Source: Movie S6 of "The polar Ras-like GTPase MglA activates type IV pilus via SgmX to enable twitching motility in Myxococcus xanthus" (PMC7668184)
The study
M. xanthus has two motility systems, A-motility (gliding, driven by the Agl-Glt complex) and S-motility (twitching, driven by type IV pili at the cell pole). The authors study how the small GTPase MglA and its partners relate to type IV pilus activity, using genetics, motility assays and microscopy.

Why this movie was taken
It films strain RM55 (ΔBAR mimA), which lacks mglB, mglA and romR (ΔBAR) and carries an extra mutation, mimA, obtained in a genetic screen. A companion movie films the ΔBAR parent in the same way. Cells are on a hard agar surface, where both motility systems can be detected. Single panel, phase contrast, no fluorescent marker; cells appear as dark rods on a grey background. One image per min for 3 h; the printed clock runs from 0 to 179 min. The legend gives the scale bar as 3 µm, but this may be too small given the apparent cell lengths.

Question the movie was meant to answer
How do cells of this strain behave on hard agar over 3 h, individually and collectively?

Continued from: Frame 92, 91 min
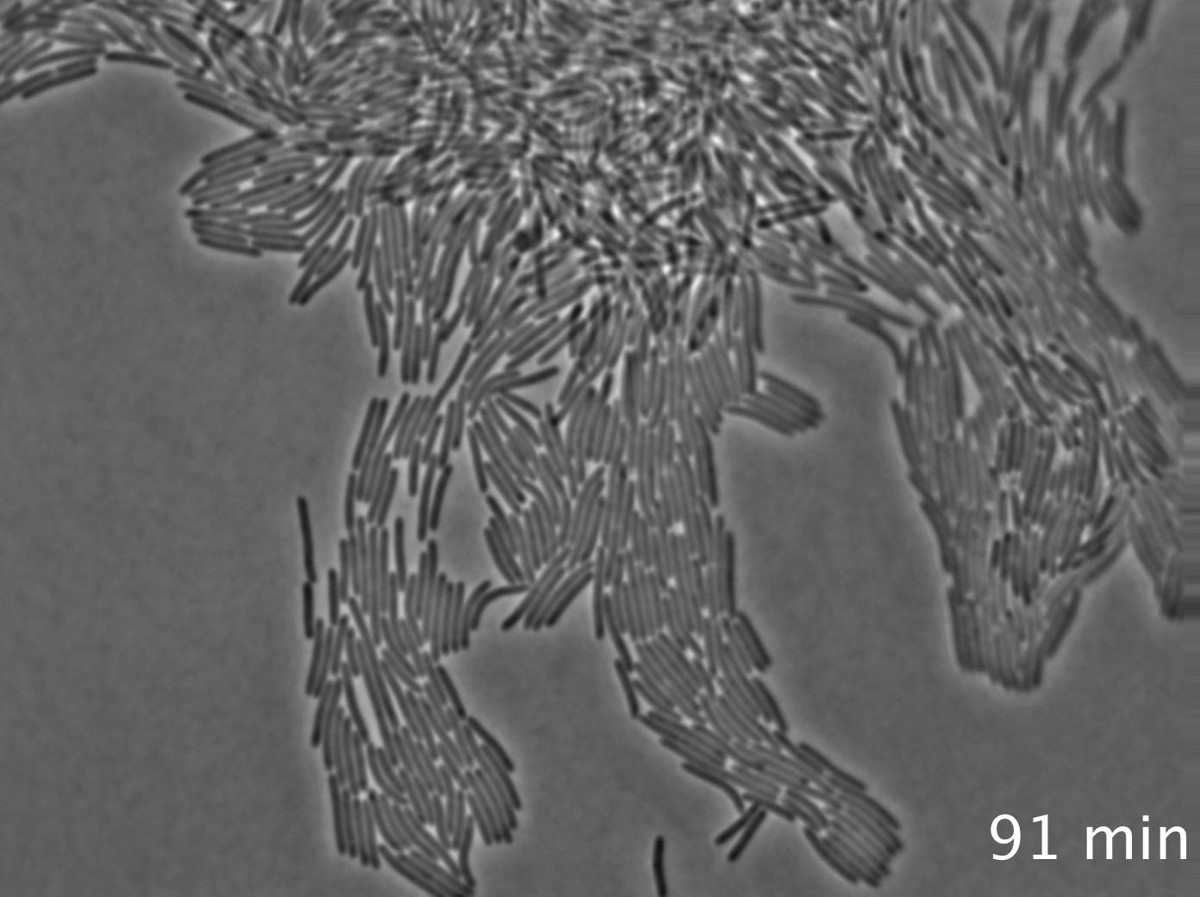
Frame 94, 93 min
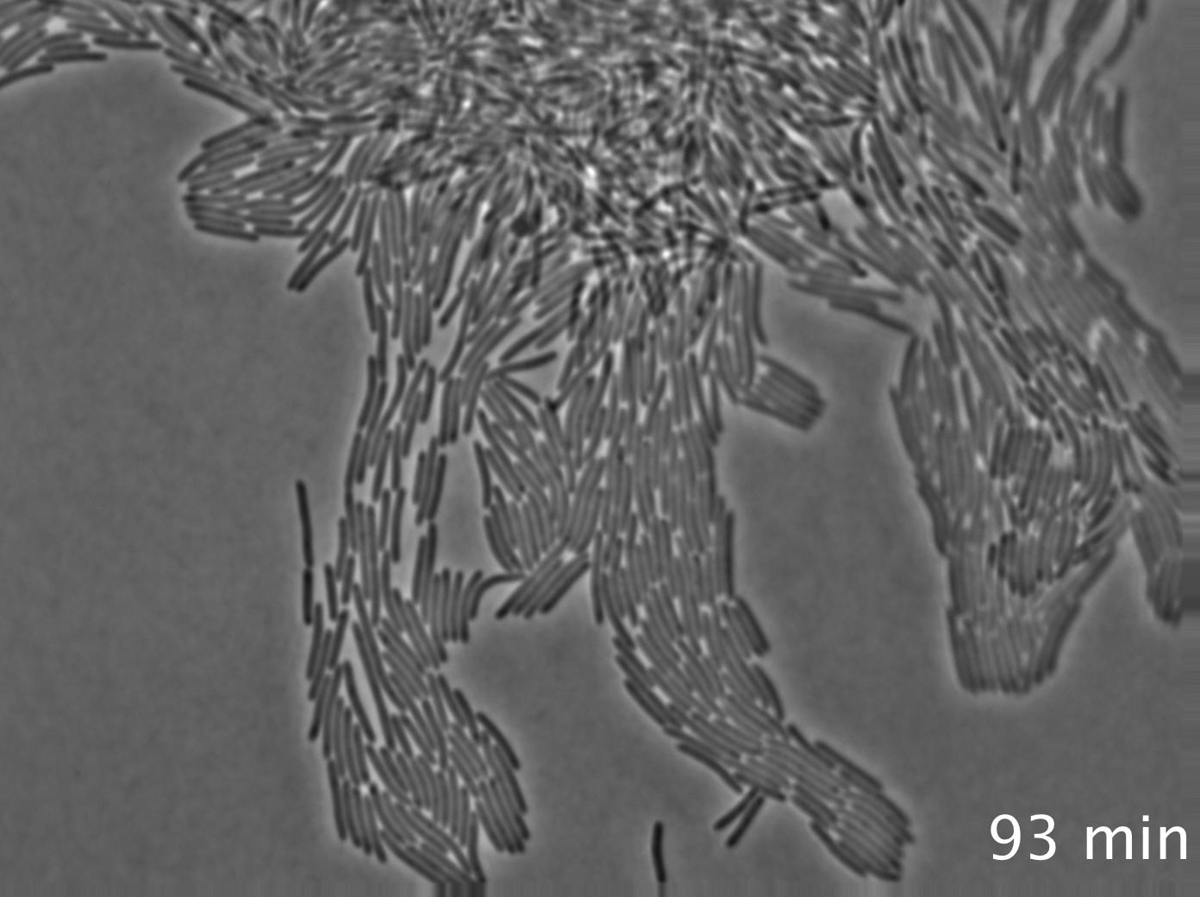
The streams are repairing their internal breaks as they advance. The bare strip at the base of the raft beside the curved cell had largely closed by 92 min, and slender files now link the mass to the raft, although a slit inside the raft persists. Followers from the mass probably slid in, because the raft's front kept going outward, but at one frame per minute I cannot exclude some cells moving back. Pili pulling on the exopolysaccharide of cells ahead would reconnect files this way, but pressure from the mass could also have refilled the gap.

Beyond drift, the raft's side lobe gained nearly half a cell length, against roughly a quarter to a third for the middle tongue and the broad sheet. The flank bundle crept only slightly, with its cells still in register. The row touching the crosswise cells barely moved beside the advancing lobe, so its contacts may be holding it back. The lone cell, close pair and stragglers still only drift.

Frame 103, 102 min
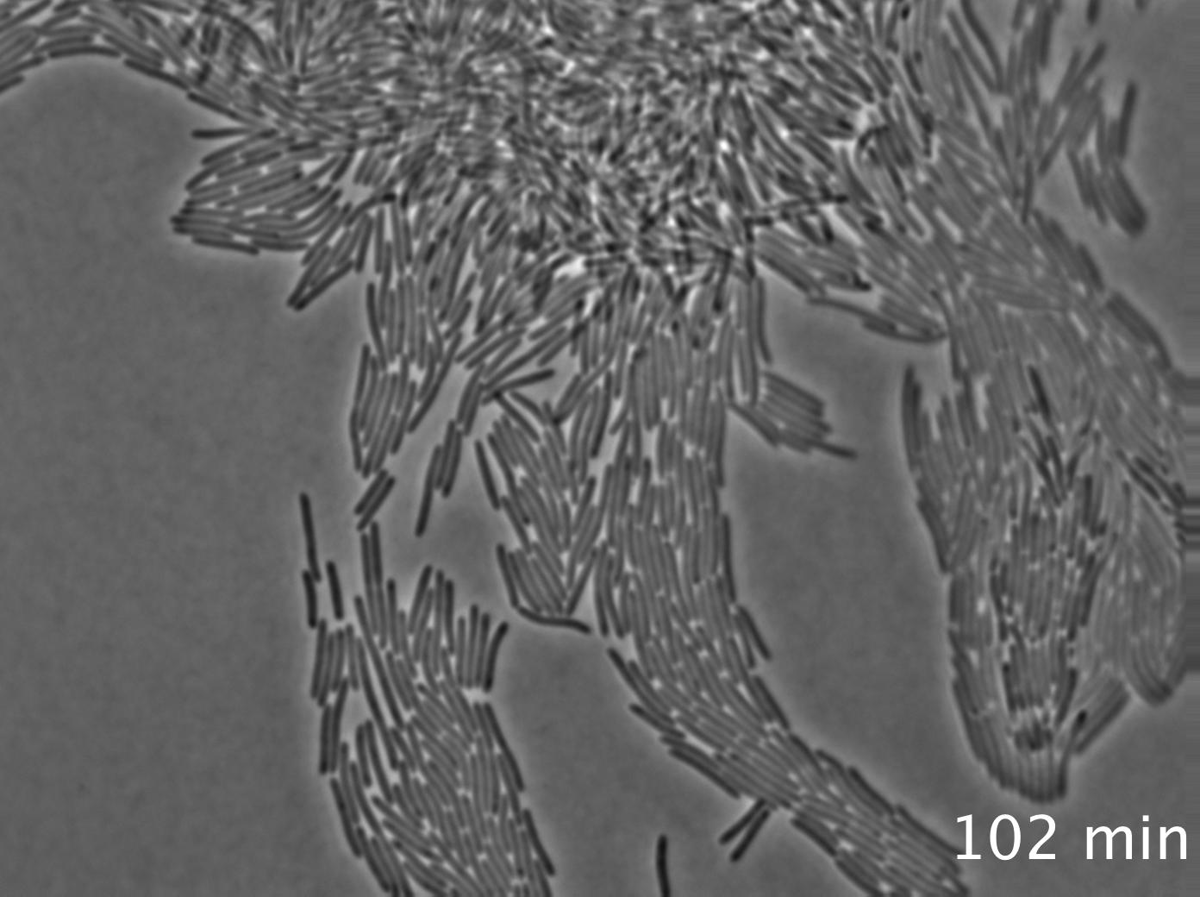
The raft beside the curved cell has nearly broken away from the mass, so the repair I described at 93 min did not last. Files at its base pulled apart by 98 min, and by 102 min only a few cells span the bare agar. Its front has left the view, but its rear keeps withdrawing. Pushing from the mass can hardly drive that, so the raft's cells probably pull on one another with pili. The row touching the crosswise cells also separated from them between 100 and 102 min, so those contacts gave way.

The broad sheet advanced about one and a half cell lengths beyond drift. A darker patch within it, probably cells climbing over their neighbours, spread almost to its front, moving faster than the edge, perhaps because pili grip exopolysaccharide on the cells beneath. In the flank bundle, one cell slid ahead from about 96 min, but kept contact. The lone cell, close pair and stragglers still only drift.

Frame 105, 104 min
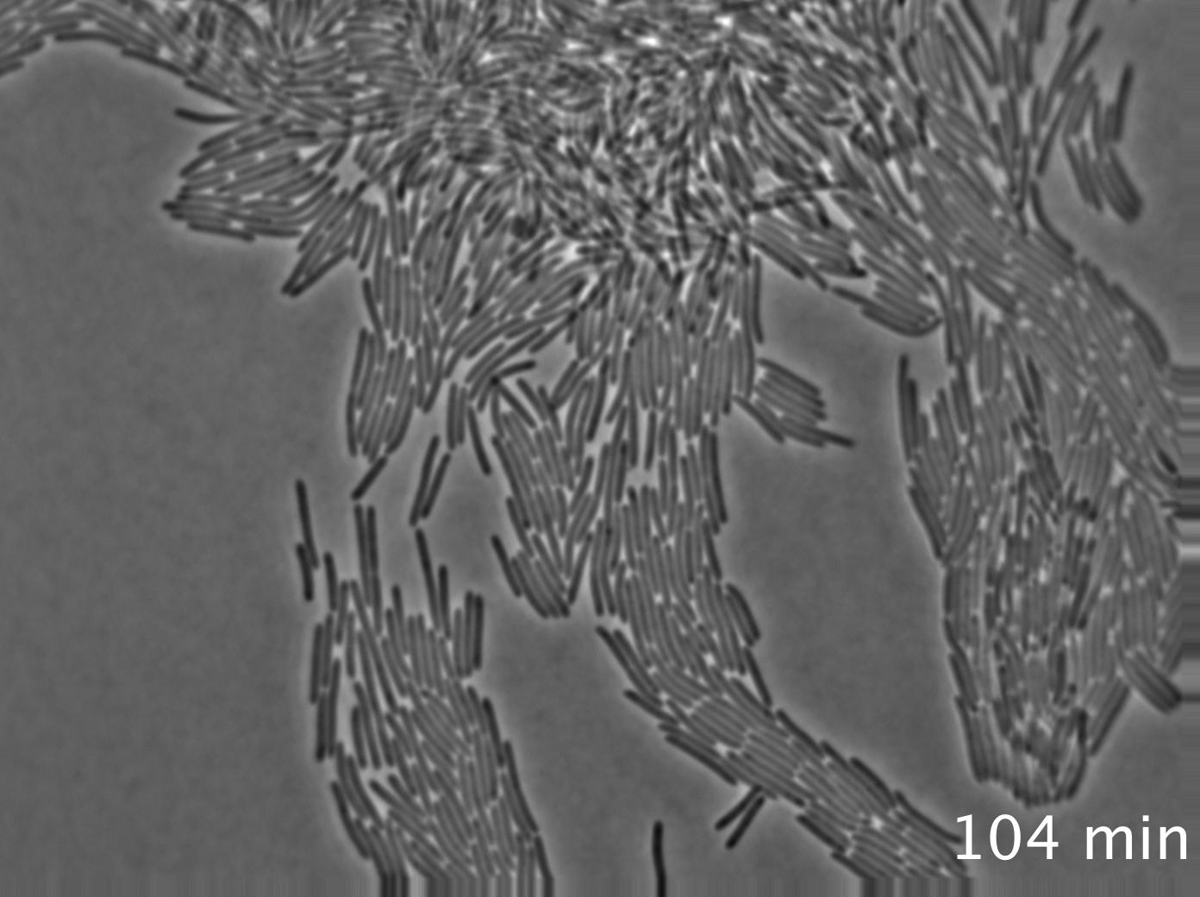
The cells are still rearranging, and individual cells can change group quickly. After the crosswise group lost the raft, one curved cell at its tip slid about a cell length in a minute, bridged to the middle tongue, and by 104 min was probably lying along that tongue's flank. A pilus gripping exopolysaccharide on tongue cells could pull it across, although its own forward heading might suffice.

The middle tongue is now also parting near its base, with small bare slits opening between successive cells. As in the raft, unequal pulling fits better than uniform pressure.

The raft's rear barely withdrew beyond drift, so its separation has paused. One rear cell now reaches toward the mass, nearly meeting two thin files, so backward movement may help keep the link. The broad sheet gained roughly a quarter of a cell length. The flank bundle, close pair and lone cell moved only with the stage.

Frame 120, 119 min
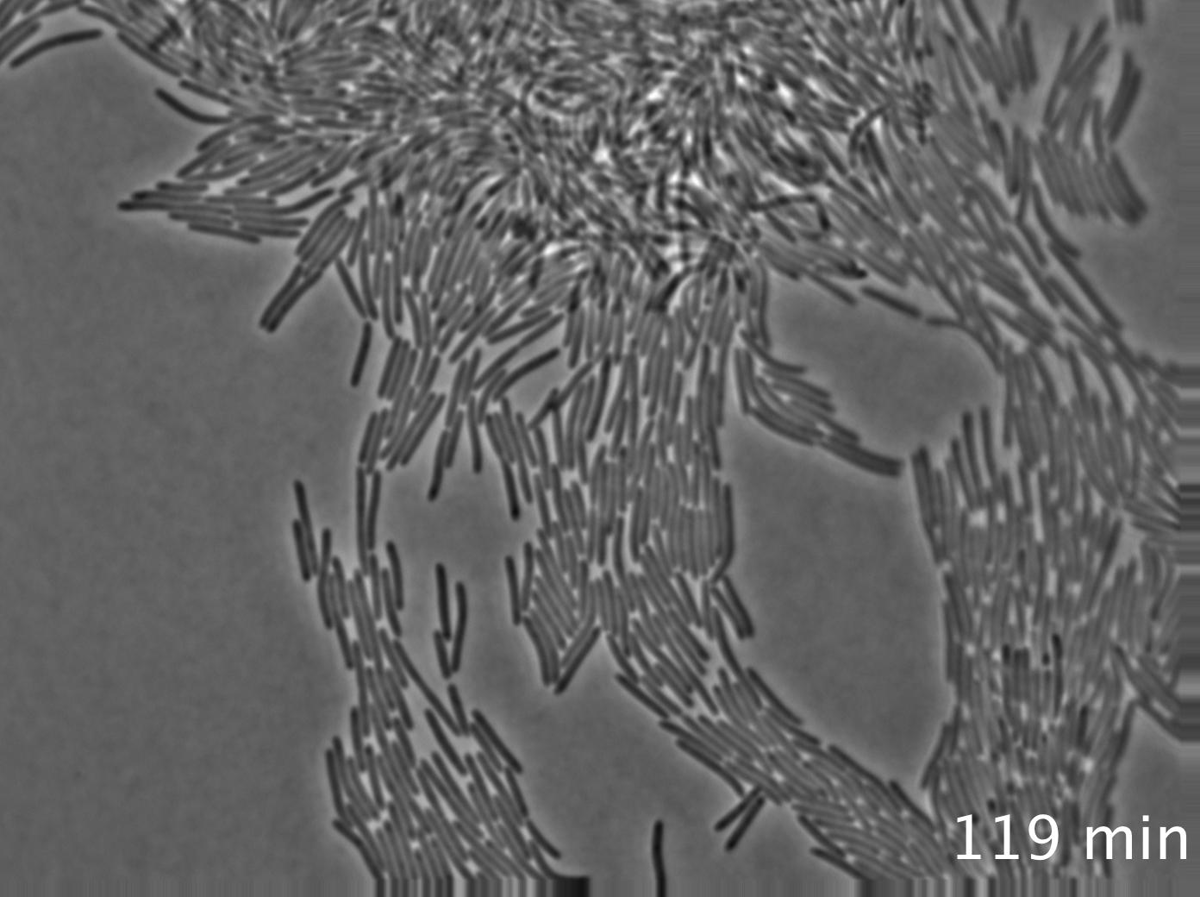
The cells are rebuilding a route between the mass and the raft, while those losing the larger group stall. Marginal cells slid out to meet the raft's rear files by about 112 min, and by 119 min a bridge only one or two cells wide carries followers into the raft. Pushing transmits poorly through so thin a file, so pili gripping exopolysaccharide on the cells ahead are a better explanation, though each cell's own heading could contribute. Nearby, the raft left behind three inner-flank cells that have hardly moved since about 114 min despite touching one another. Small clusters may offer too little to pull on.

The broad sheet's front left the view, while its inner rear withdrew and its connection to the mass thinned. The middle tongue's basal slits largely closed, so its parting was temporary. The flank bundle gained nearly a cell length, drawing into a slender file. The close pair and lone cell stayed put.

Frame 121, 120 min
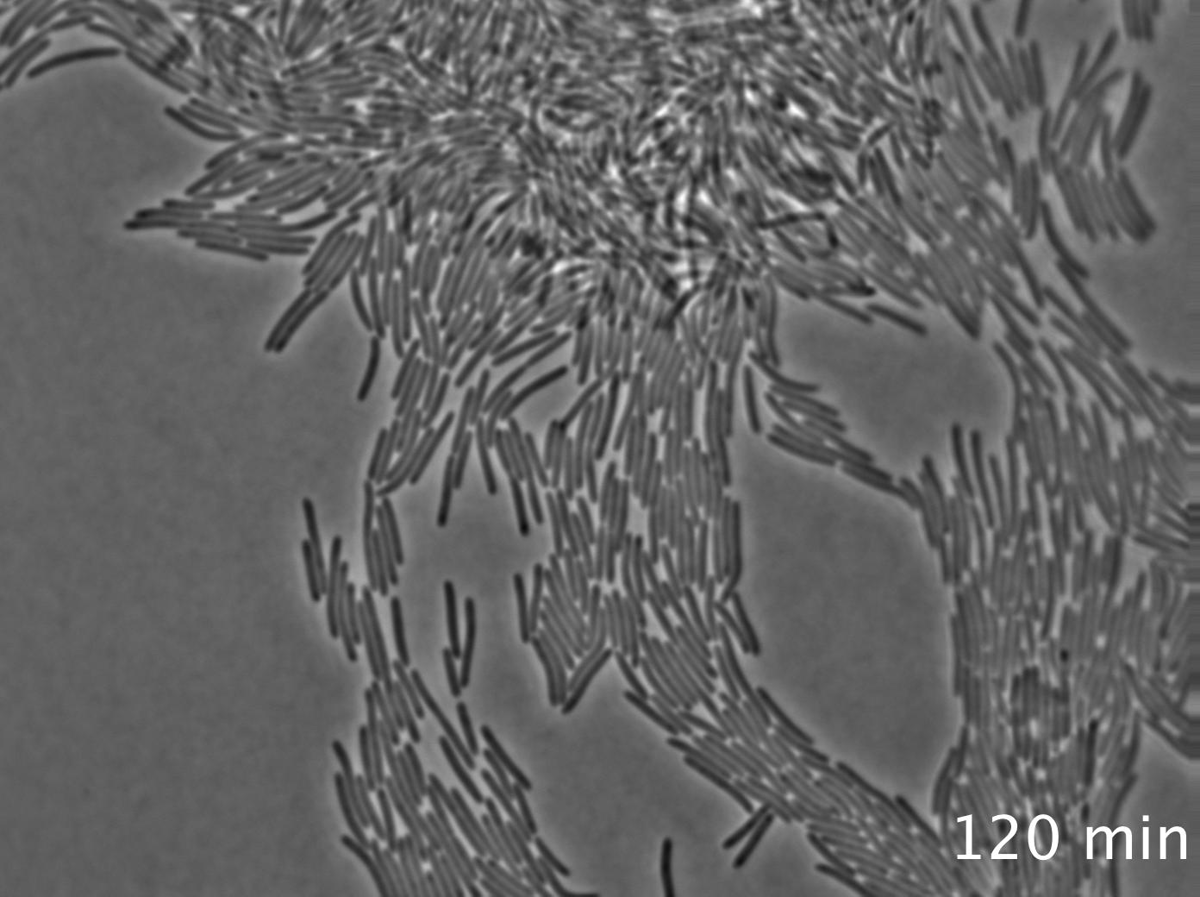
The cells are trading one contact for another. At the sheet's inner rear, the thin file linking it to the mass broke within a minute. One curved cell apparently slid on about a cell length toward the sheet, while the cell behind it moved only with the stage. Meanwhile the flank bundle closed a gap of less than half a cell length and its leading end now meets the sheet's rear edge, as the bundle pulls away from a cell at its base. Pili reaching the sheet's exopolysaccharide could have drawn it across, but its existing outward heading would also explain the meeting.

Followers keep crossing the narrow bridge into the raft, some advancing about half a cell length beyond drift, and another has curved into its base. Such movement along so thin a file again favours active pulling. The three left-behind cells, close pair and lone cell stay put, so contact alone still does not guarantee movement.

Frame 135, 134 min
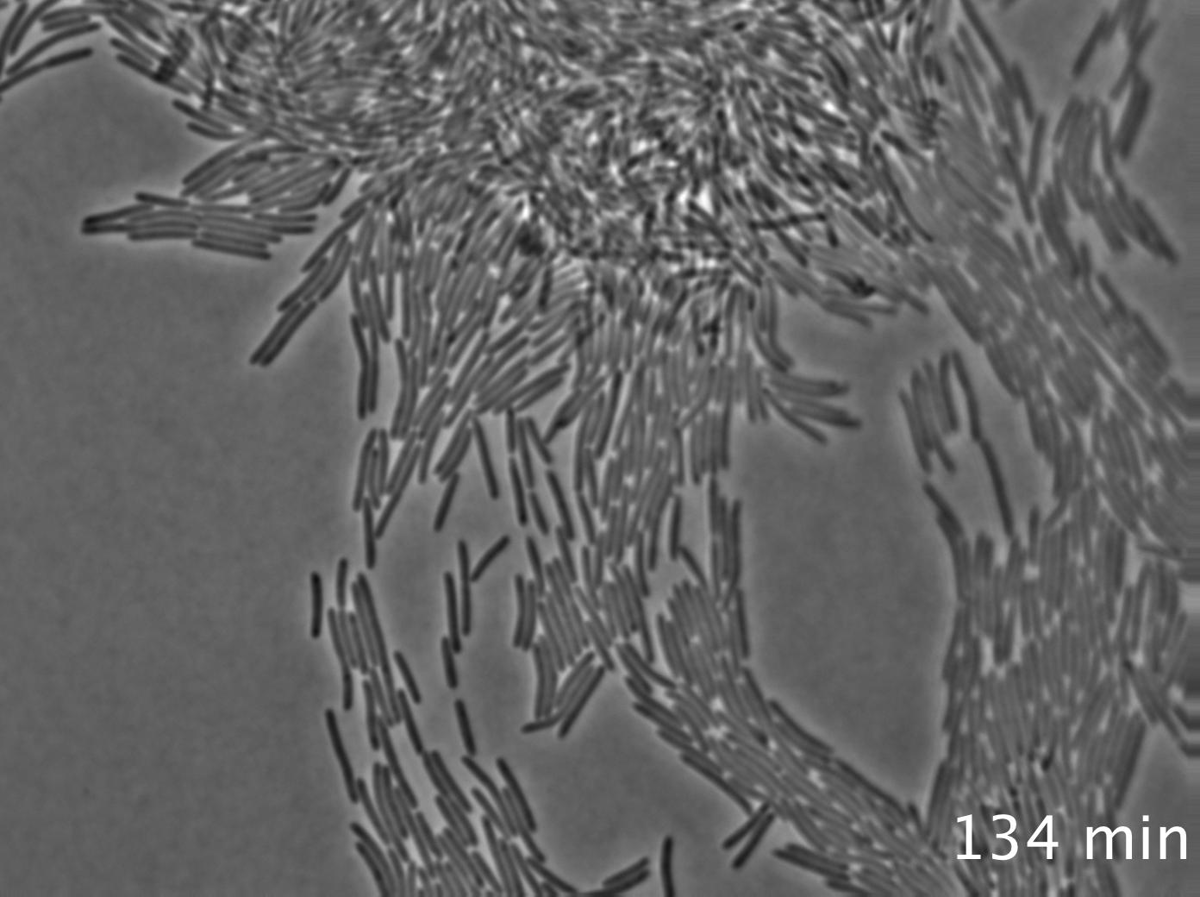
The cells are still trading connections, and some now clearly slide back toward the mass. The flank bundle thinned into a file bridging the middle tongue and the sheet, then parted by 127 min, leaving a short fan on the tongue's side. About half a dozen cells at the sheet's rear then slid backward roughly a cell length as the sheet's edge withdrew outward, and by 134 min only a slender file links them. Opposed motion in one group favours locally generated force, probably pili pulling on nearby exopolysaccharide. Without MglA, MglB and RomR, either pole might lead, but I cannot tell whether these cells reversed.

Meanwhile a broad stream from the mass thickened along the sheet's outer flank, restoring a wide link. The middle tongue is parting near its base again, and the raft is loosening, its bridge nearly broken. One of the three left-behind cells slid back about half a cell length, so stalling can be temporary. The close pair and lone cell stay put.

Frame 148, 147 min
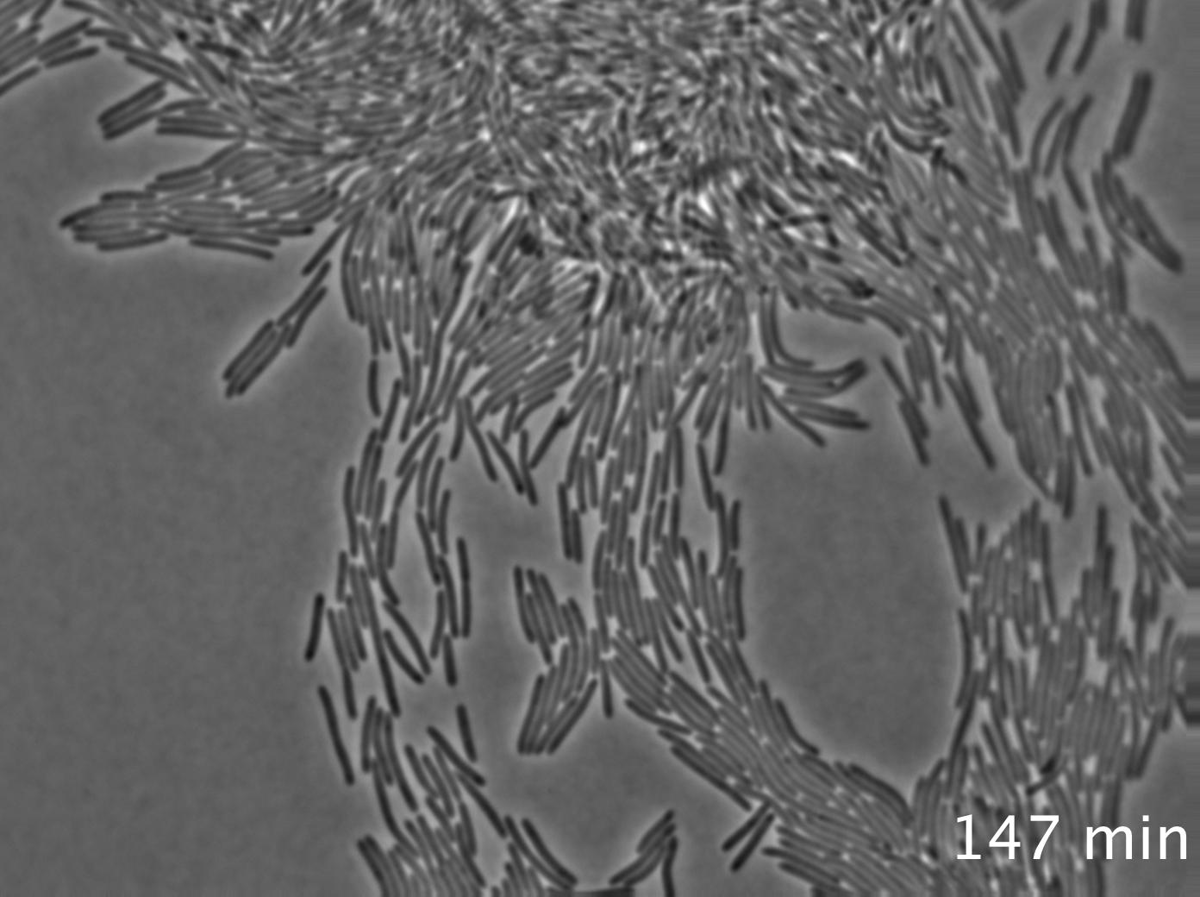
The mass is recapturing cells from the sheet while the sheet itself pulls away. The backward-moving bundle slid on toward the mass, touched its margin by about 138 min and lost its file to the sheet by 140 min. It then slowed and now fringes the mass. Pili pulling on the mass's exopolysaccharide could explain that capture, though the marginal cells also moved out to meet it. The stream I described as restoring a wide link has split. Between about 143 and 147 min bare agar opened between its inner part and the sheet's ragged rear, leaving the outer strand.

Meanwhile followers rebuilt the raft's nearly broken bridge as two slender files, one apparently taking in the left-behind cells, so stalling again looks reversible. A side cluster of the middle tongue lost its direct link to the mass but still touches the tongue. A few cells slid up to the lone cell, which, like the close pair, has not moved.

